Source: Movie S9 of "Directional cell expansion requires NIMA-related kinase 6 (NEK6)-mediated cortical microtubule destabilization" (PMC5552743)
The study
The authors ask how NIMA-related kinase 6 (NEK6) acts on the microtubules lying under the plasma membrane of Arabidopsis epidermal cells, which guide the direction of cell growth. They use mutants, overexpression, live imaging and biochemistry.

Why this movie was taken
Microtubules sometimes come away from the cell cortex, and the authors wanted to see NEK6 on one of these. Seedlings 4 days old express NEK6-GFP and the microtubule marker mCherry-TUB6; the epidermal cell is from a hypocotyl or cotyledon (not stated which). Spinning-disk confocal, one image every 3 s; printed clock 0 to 237 s. Scale bar 5 µm. Panels: left, NEK6 (grey); middle, microtubules (grey); right, merge (labelled "Marge"), with NEK6-GFP in magenta and microtubules in green. The white line is drawn by the authors along the detached microtubule they follow; a yellow arrowhead, when present, is their pointer to NEK6-GFP signal.

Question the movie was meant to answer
Where is NEK6 relative to the detached microtubule, and what do both do over time?

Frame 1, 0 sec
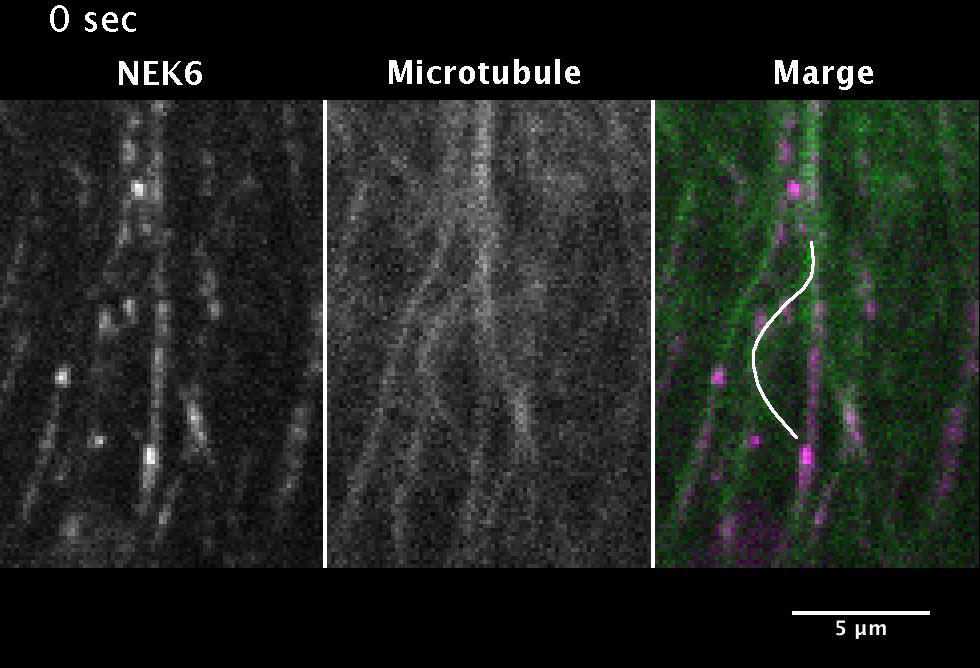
Cortical microtubules in this epidermal cell lie just under the plasma membrane. In plant cells generally, they are held there along their length while their ends grow and shrink, and they guide cellulose synthase, so their alignment helps set the direction of cell expansion. A stretch that loses its attachment is free to bend under polymerisation forces or cytoplasmic streaming, and can leave the common alignment. NEK6 is a kinase that, from other work, phosphorylates β-tubulin and promotes microtubule depolymerisation. The movie asks whether it sits on such a stray microtubule and what follows.

At the start, most microtubules run roughly parallel, some converging into a brighter, probably bundled, track. NEK6 is spread unevenly along this array, as bright puncta and longer streaks that largely follow microtubules, so the kinase seems to gather at particular stretches rather than coat the polymer uniformly. The microtubule the authors follow departs from its straight neighbours in a bow several micrometres long, as expected if its middle is unanchored, though one image cannot prove detachment. A couple of modest NEK6 patches lie by the upper part of its bend; the strong streak near its lower end follows the neighbouring straight track. Whether NEK6 is acting on the bowed microtubule cannot yet be told.

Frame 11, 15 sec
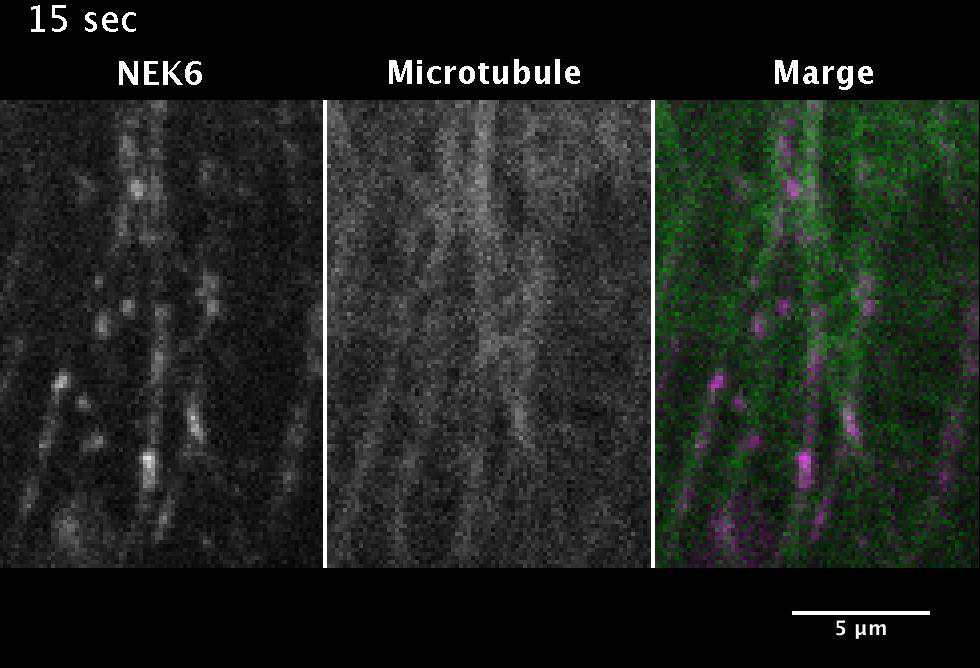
The microtubules around the central track are mobile over these 15 s, as expected of polymer loosely held at the cortex. The bow the authors marked is still partly visible at 6 s, then breaks up into faint pieces, and by 15 s it can no longer be followed. Meanwhile a microtubule appears on the opposite side of the track, and by 15 s it bulges outward and seems linked to the track by a short oblique stretch. The freed polymer may have swung across the track, probably pushed by cytoplasmic streaming. Loss of the first bow by depolymerisation or drift out of focus, with a second microtubule coming into view, would look similar.

Most NEK6 barely moves. The two patches by the old bend stay put as the bow fades, which weakens the idea that they ride on it and suggests cortical or residual-microtubule anchoring. Two puncta already present on the opposite side now lie along the new bulge, so NEK6 may be contacting the mobile polymer there.

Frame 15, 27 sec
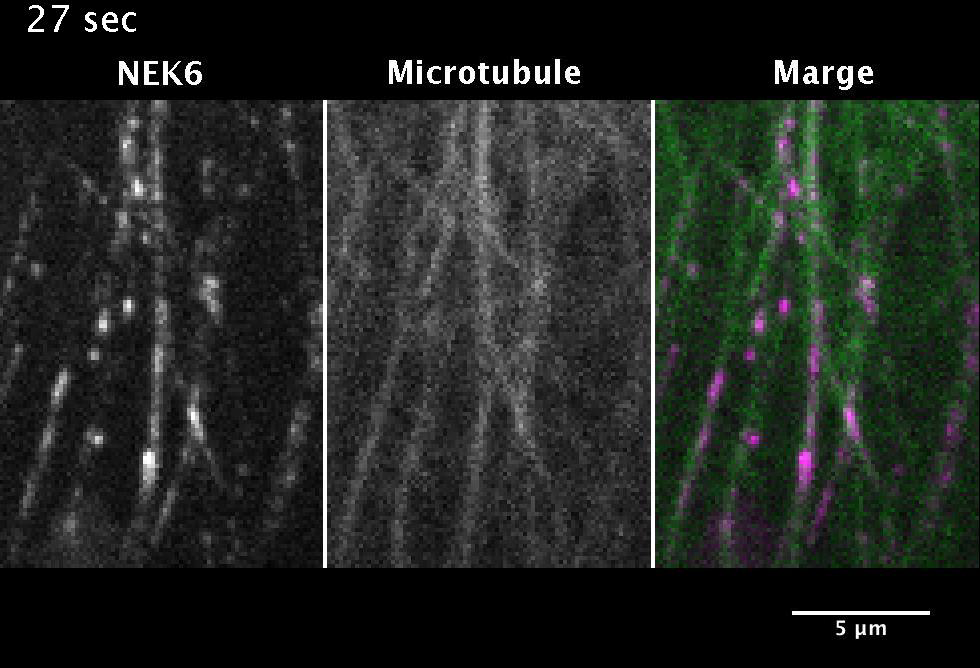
The stray polymer beside the central track shifts around a spot where NEK6 stays put. The lower part of the bulge changes path over these 12 s, with an oblique stretch clearest at 21 s. By 24 to 27 s an upper strand links the track to the brightest point of the bulge, exactly where the two NEK6 puncta sit as one irregular patch. NEK6 could mark a crossover or an attachment that pins the polymer while its flanks move, though co-localisation does not show that it does the holding. Both channels sharpen at 24 to 27 s, so some newly visible strands probably came into focus rather than grew.

On the other side, the two old NEK6 patches still hold position. Nearby, however, a small punctum that has been moving since about 6 s climbs nearly 2 µm toward them, along a straight path at a steady 9 µm/min. Microtubule signal along this path is faint ahead of the punctum and drops to background behind it, which favours NEK6 riding a shrinking end. The polymer is too dim to see its tip in any one frame, so transport along it is not excluded.

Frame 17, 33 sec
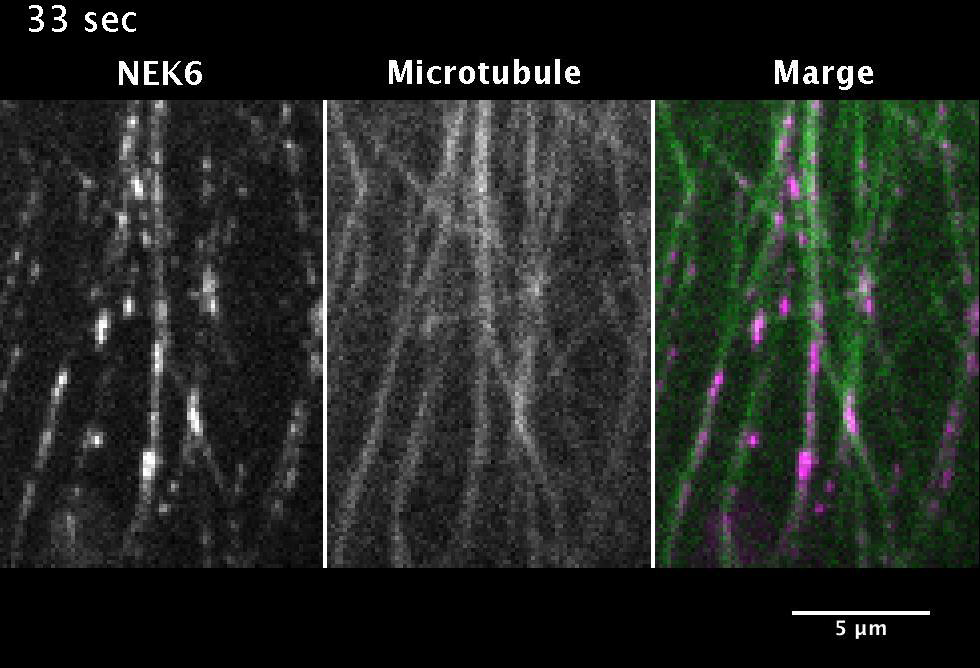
NEK6 behaves like a moving particle being captured by a stationary one. The small punctum keeps climbing at about 10 µm/min, nearly touches the lower of the two old patches at 30 s, and by 33 s the two form one elongated patch. The patch itself hardly moves. No polymer signal is left on the path behind the punctum, so a shrinking microtubule probably delivered its end-bound NEK6 to a fixed cluster and then stopped or vanished there. The tip itself is not resolved, and transport along a faint polymer remains a weaker alternative.

Across the track, the mobile microtubule again rearranges around the NEK6 patch, which holds its place. The upper link seen at 27 s is lost, a short, nearly transverse stretch joins the patch to the track at 30 s, and by 33 s a steeper strand runs from the patch down to the crossover below. This strengthens the impression of a pinned point with loose flanks, though NEK6 could mark the pin without making it. Sharper microtubules at 33 s partly reflect focus, not necessarily growth.

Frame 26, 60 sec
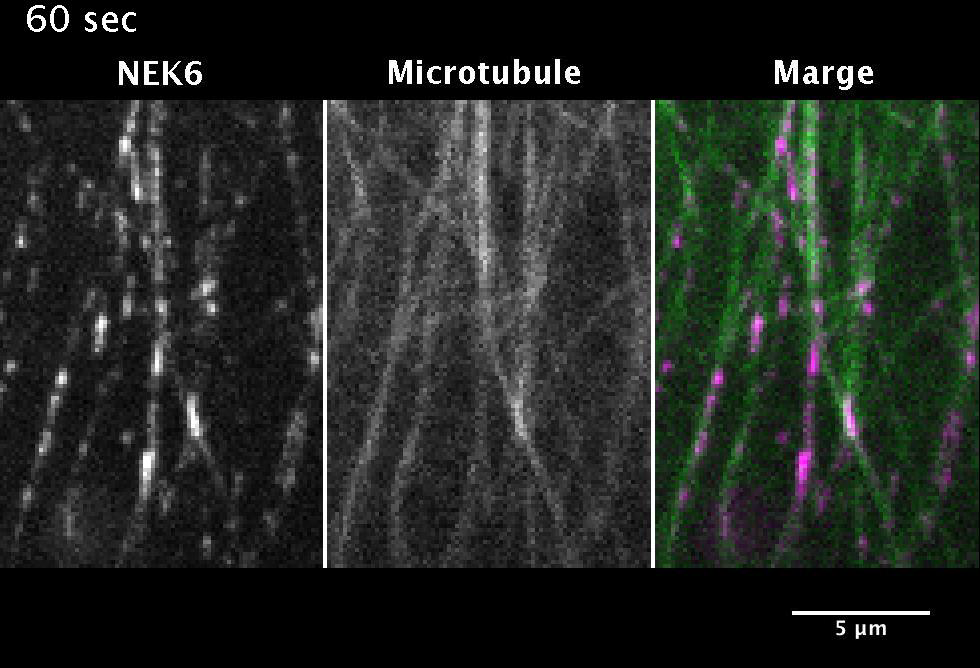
The stray polymer now seems to span the central track. A thin, shallowly oblique strand runs from near the old NEK6 patches, across the track, to the NEK6 patch on the far side. It stays traceable from 33 to 60 s, weaker beyond the track after about 42 s. Such persistence suits a loose microtubule held near both ends, though one polymer cannot be proved across the crowded track.

NEK6 holds place on both sides, and the cluster that took in the moving punctum has not moved on. The far patch breaks into several spots at 57 s, then lies obliquely, roughly along the strand, at 60 s, so contact probably persists while NEK6 rearranges locally. A pinned crossover remains plausible. Lower down, another NEK6 punctum, still until about 50 s beside the lower array, leaves it and shifts about 1 µm toward the track by 60 s. No microtubule is resolved beneath it, so whether polymer carries it is unknown.

Below the crossover, microtubule signal along the central track fades while its NEK6 streak persists. Local polymer loss is possible, but mCherry is dimmer elsewhere too, so bleaching or focus may contribute. No shrinking end is resolved, leaving NEK6-driven depolymerisation undemonstrated.

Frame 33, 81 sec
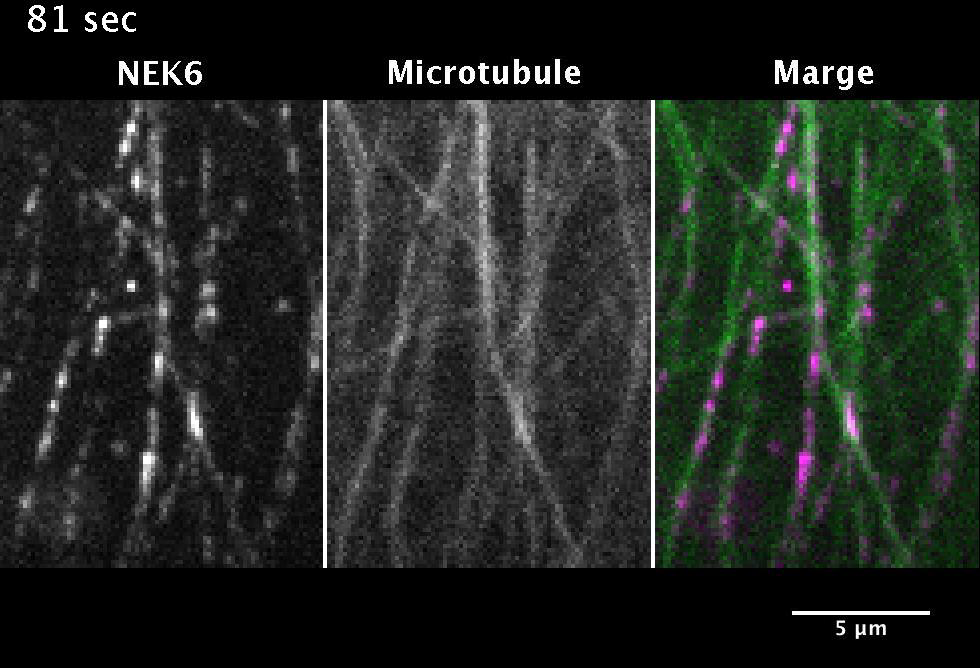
NEK6 now lies along the stray polymer as well as at its contact points. From 75 s a faint, nearly continuous NEK6 line joins the old cluster to the central track, matching a thin microtubule that bends at the cluster. This supports the cluster as a contact or pinning point and suggests low-level NEK6 binding along the polymer between. NEK6 also faintly lines an oblique microtubule crossing the array above, so this is not peculiar to the stray one. Better focus may have revealed both lines rather than new NEK6 arriving.

Beyond the track, the strand reaching the far NEK6 patch is still visible at 66 s, then largely lost. That side may have shortened, detached or left focus; no retreating end shows which. The far patch stays, now as two spots, so its persistence does not depend visibly on that link. Meanwhile, a small NEK6 punctum lying on the strand around 63 s shifts upward by about 0.7 µm and ends up clear of it, perhaps released or carried by another microtubule.

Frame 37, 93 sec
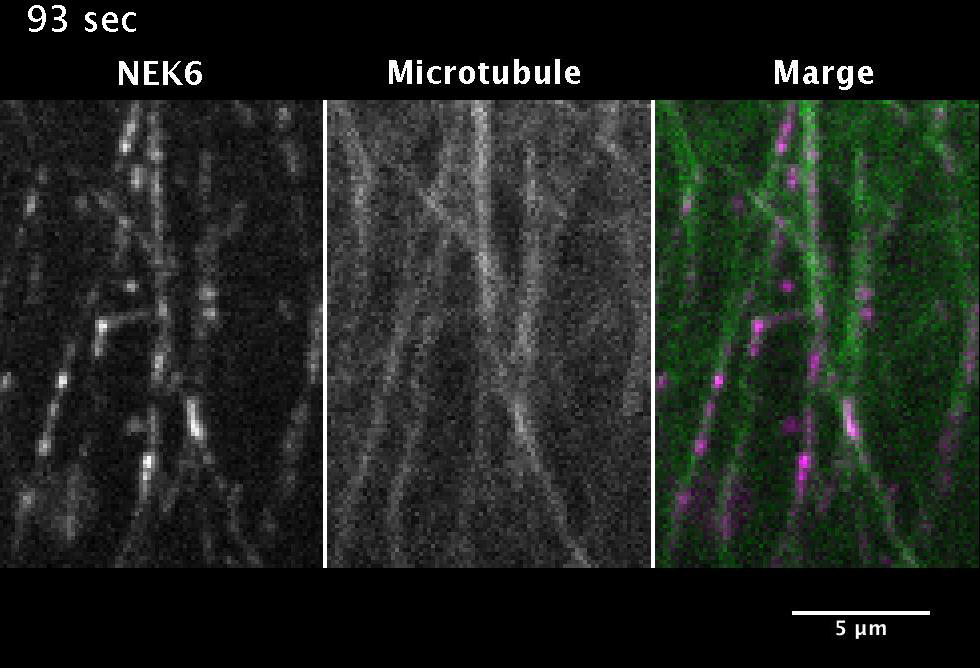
NEK6 stays on the link between the old cluster and the central track and becomes more distinct there relative to the rest of the array. The kinase line is present throughout these 12 s and is clearest at 93 s, when most other NEK6 spots are equal or dimmer. This weakens the idea that better focus alone revealed it and suggests that NEK6 is enriched along this stretch. The thin microtubule beneath is noisy but still detectable, clearest at 90 s and weaker at 93 s. One weaker frame is within the noise, so no thinning or depolymerisation under NEK6 is shown yet.

The link keeps its shape, anchored at the cluster and the track, which fits a microtubule now held at both ends. The far NEK6 spots and the punctum displaced earlier also stay put. By contrast, a faint punctum beside the lower track wanders irregularly about 1 µm upward and toward the track, more like a loosely held or cytoplasmic particle than steady travel on a microtubule end.

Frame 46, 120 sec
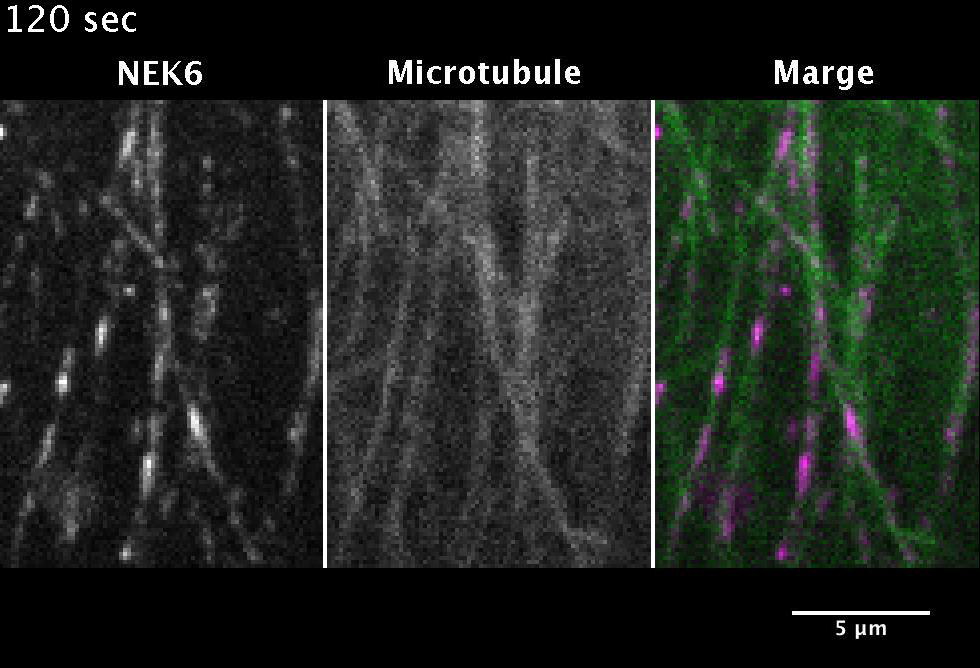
The bent link between the old NEK6 cluster and the central track breaks away from the cluster and retracts toward the track, with NEK6 gathered on the retreating part. The NEK6 line is complete at 93 s. At 96 s a gap opens beside the cluster and the remaining line brightens. At 99 s only a compact spot is left, closer to the track, and by 102 s it is gone. Microtubule signal along the link fades over the same frames. Losing about 1.7 µm in 9 s, some 10 µm/min, fits rapid shrinkage with NEK6 at the shortening end, and plus ends can shrink faster in Arabidopsis cotyledon cells (about 19 µm/min; PMC5443160). Release or severing at the cluster may have started it, and the faint polymer tip itself is not seen.

The cluster survives as a compact streak along the main array, so NEK6 there did not depend on the link. The far patch also persists, while the punctum beside the lower track keeps wandering and dims after 114 s.

Above, NEK6 becomes a more distinct line along the other oblique microtubule from 99 s, yet that polymer remains traceable at 120 s. NEK6 enrichment thus need not cause immediate loss.

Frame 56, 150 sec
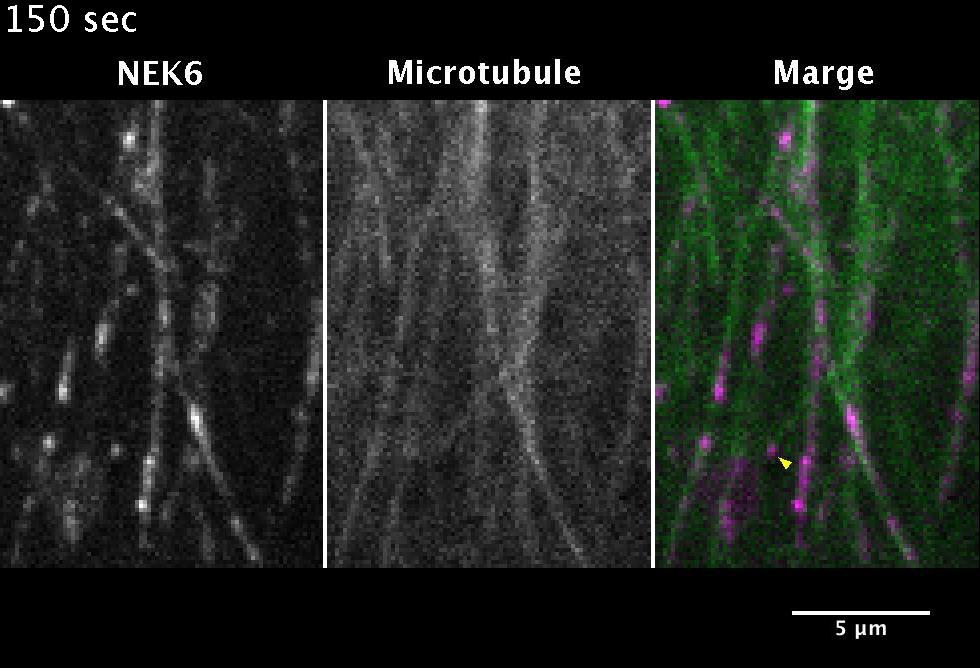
A stray microtubule again leaves the central track, now swinging toward the side of the old clusters, with NEK6 on it. Below the crossover it still lies close to the track at 135 s, tilts away at 138 s, and from 141 to 147 s runs obliquely toward the lower array; it is fainter at 150 s. A small NEK6 punctum, the one the authors point to, brightens on the outer part of this strand at 138 s, about 1 µm from the track's strong NEK6 streak, then hardly moves. Their joint arrival suggests that the loosened polymer swung sideways carrying bound NEK6. The wandering punctum was last clear about 1.4 µm away at 123 s, so this may be the same particle rather than new NEK6.

Separately, the NEK6 spot at the lower end of the track climbs about 1.9 µm toward that streak, averaging nearly 4 µm/min. This is steady, directed motion, compatible with riding a microtubule end, though no end is resolved and the faint NEK6 line left below it argues against complete loss of polymer there.

The upper oblique NEK6 line and the far patch persist, so NEK6 binding alone still does not predict disassembly.

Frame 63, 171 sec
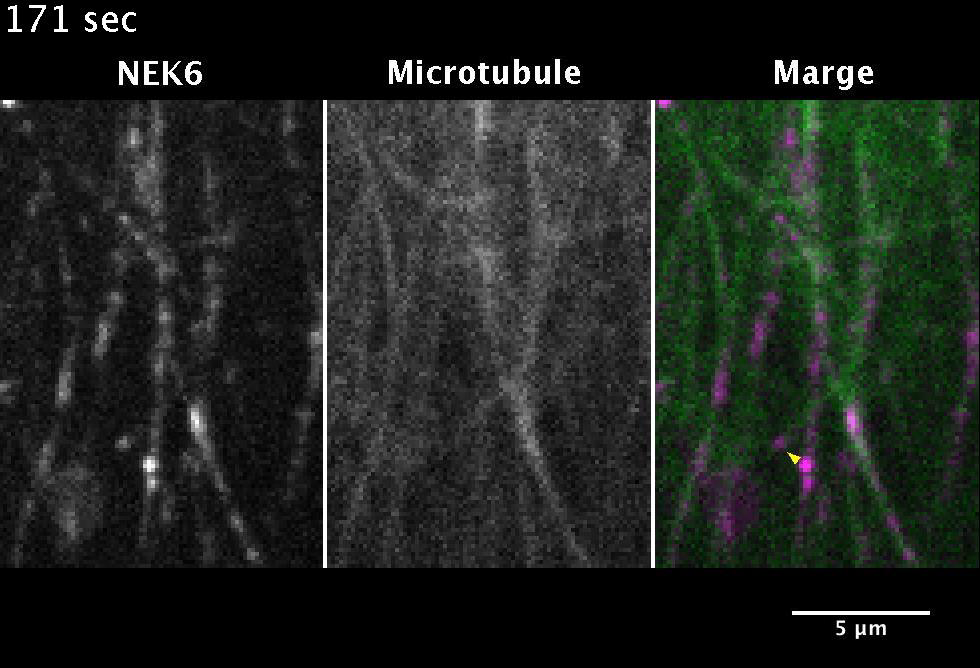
The stray strand is still linked to the crossover, and the NEK6 punctum the authors follow appears to lie on its outer part. The faint microtubule is clearest around 156 to 159 s. By 171 s only the stretch nearest the crossover is readily traceable, but its path extends toward the punctum. The punctum itself shifts only about 0.4 µm, upward and toward the track, late in the interval. This supports NEK6 riding the loosened polymer over fresh landing beside it. The small inward shift could mean the strand is shortening or swinging back, but its outer end is too faint to tell.

On the neighbouring track, the climbing NEK6 spot slows to roughly 2 to 3 µm/min and packs against the streak above, leaving two adjacent bright spots. Like the earlier merger, this suggests NEK6 accumulates where a moving particle meets a stationary one, possibly gathered by a shrinking end. Faint NEK6 still lies below, so complete polymer loss remains unlikely.

The upper oblique microtubule remains traceable with NEK6 on it.

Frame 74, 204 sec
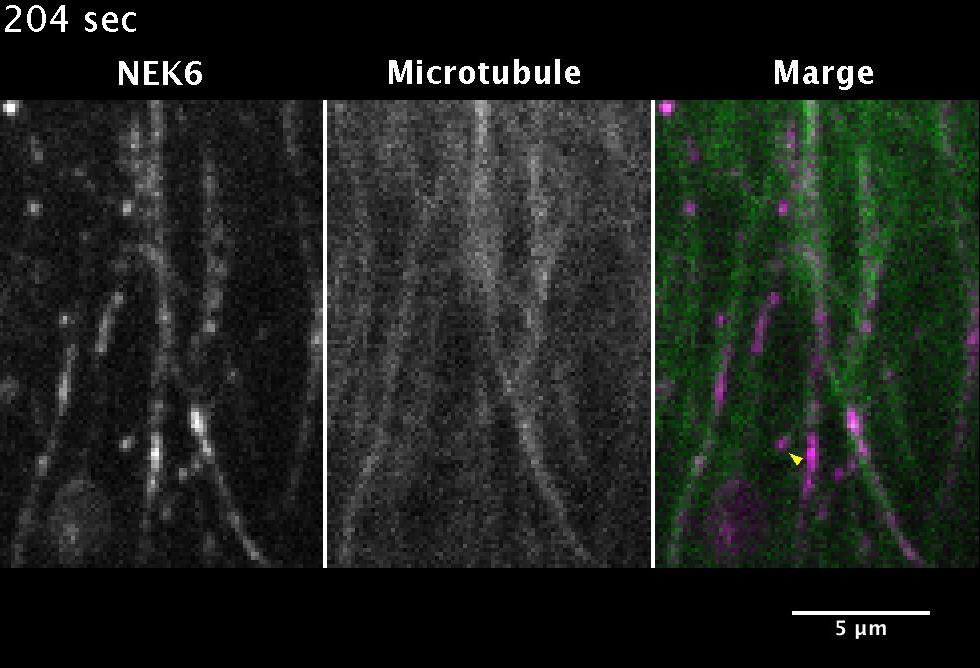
The loosened microtubule probably swings against its neighbour and springs back, carrying NEK6 with it. The followed punctum sits beside the bright NEK6 streak at 174 s and cannot be separated from it at 177 s. It is distinct again at 180 s and is back about 1 µm away by 189 s, when the faint strand from the crossover again runs toward it. This round trip favours sideways swinging over the shortening considered earlier, and suggests NEK6 stays bound while its microtubule moves. The punctum then holds still to 204 s, with the strand clear beneath it at 198 to 201 s and fainter at 204 s. Faint polymer seems to reach about half a micrometre beyond the punctum, so NEK6 lies near the outer end, perhaps not exactly at it.

Above, the upper oblique microtubule is finally lost. Its NEK6 line thins by 183 to 189 s while polymer is still visible, then the polymer fades and is untraceable by 204 s. Neighbouring microtubules sharpen meanwhile, so disassembly or movement out of the plane is likelier than bleaching. NEK6 may precede loss with a delay, but no shrinking end is seen.

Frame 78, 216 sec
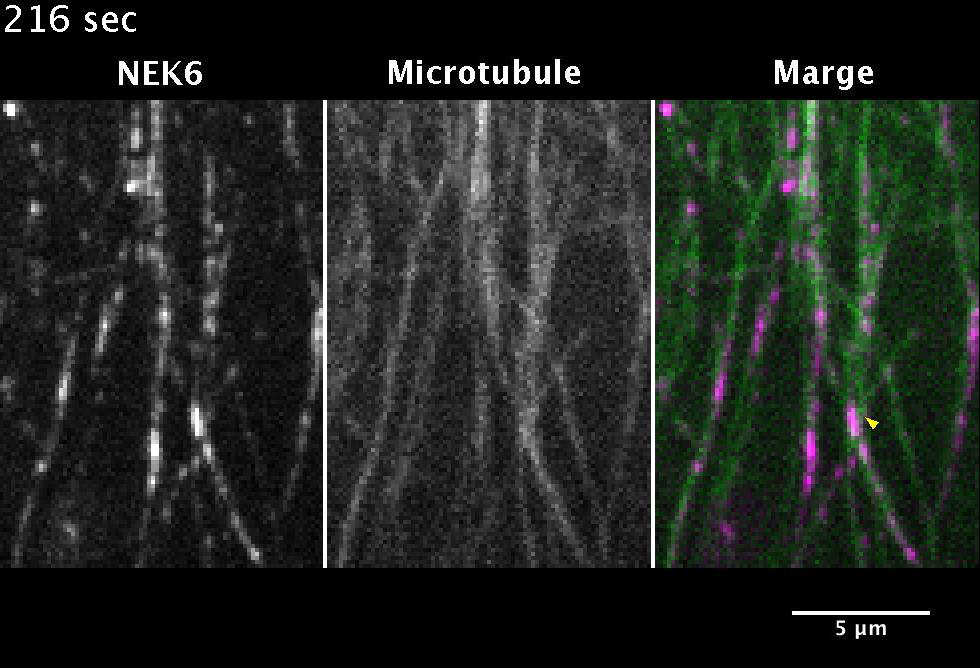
The loosened microtubule now seems to swing across the central track while shortening, with NEK6 riding near its outer end. The followed punctum edges inward by 207 s, reaches the track's NEK6 streak at 210 s, lies just below the crossover at 213 s and merges with the neighbouring oblique microtubule's NEK6 streak by 216 s. Its distance from the crossover falls from about 2.7 to about 0.5 µm between 207 and 213 s. That is roughly 20 µm/min, close to plus-end shrinkage measured in Arabidopsis cotyledon cells (about 19 µm/min; PMC5443160).

A pure swing about the crossover should keep that distance, so the shortening set aside earlier regains support. Folding, tilting out of the plane or NEK6 sliding along the strand could look similar, as the tip itself is not resolved while it moves. Still, no strand or punctum is left at the old position at 213 to 216 s, when both channels are sharper. That favours real loss or relocation, and again delivers moving NEK6 to a stationary cluster.

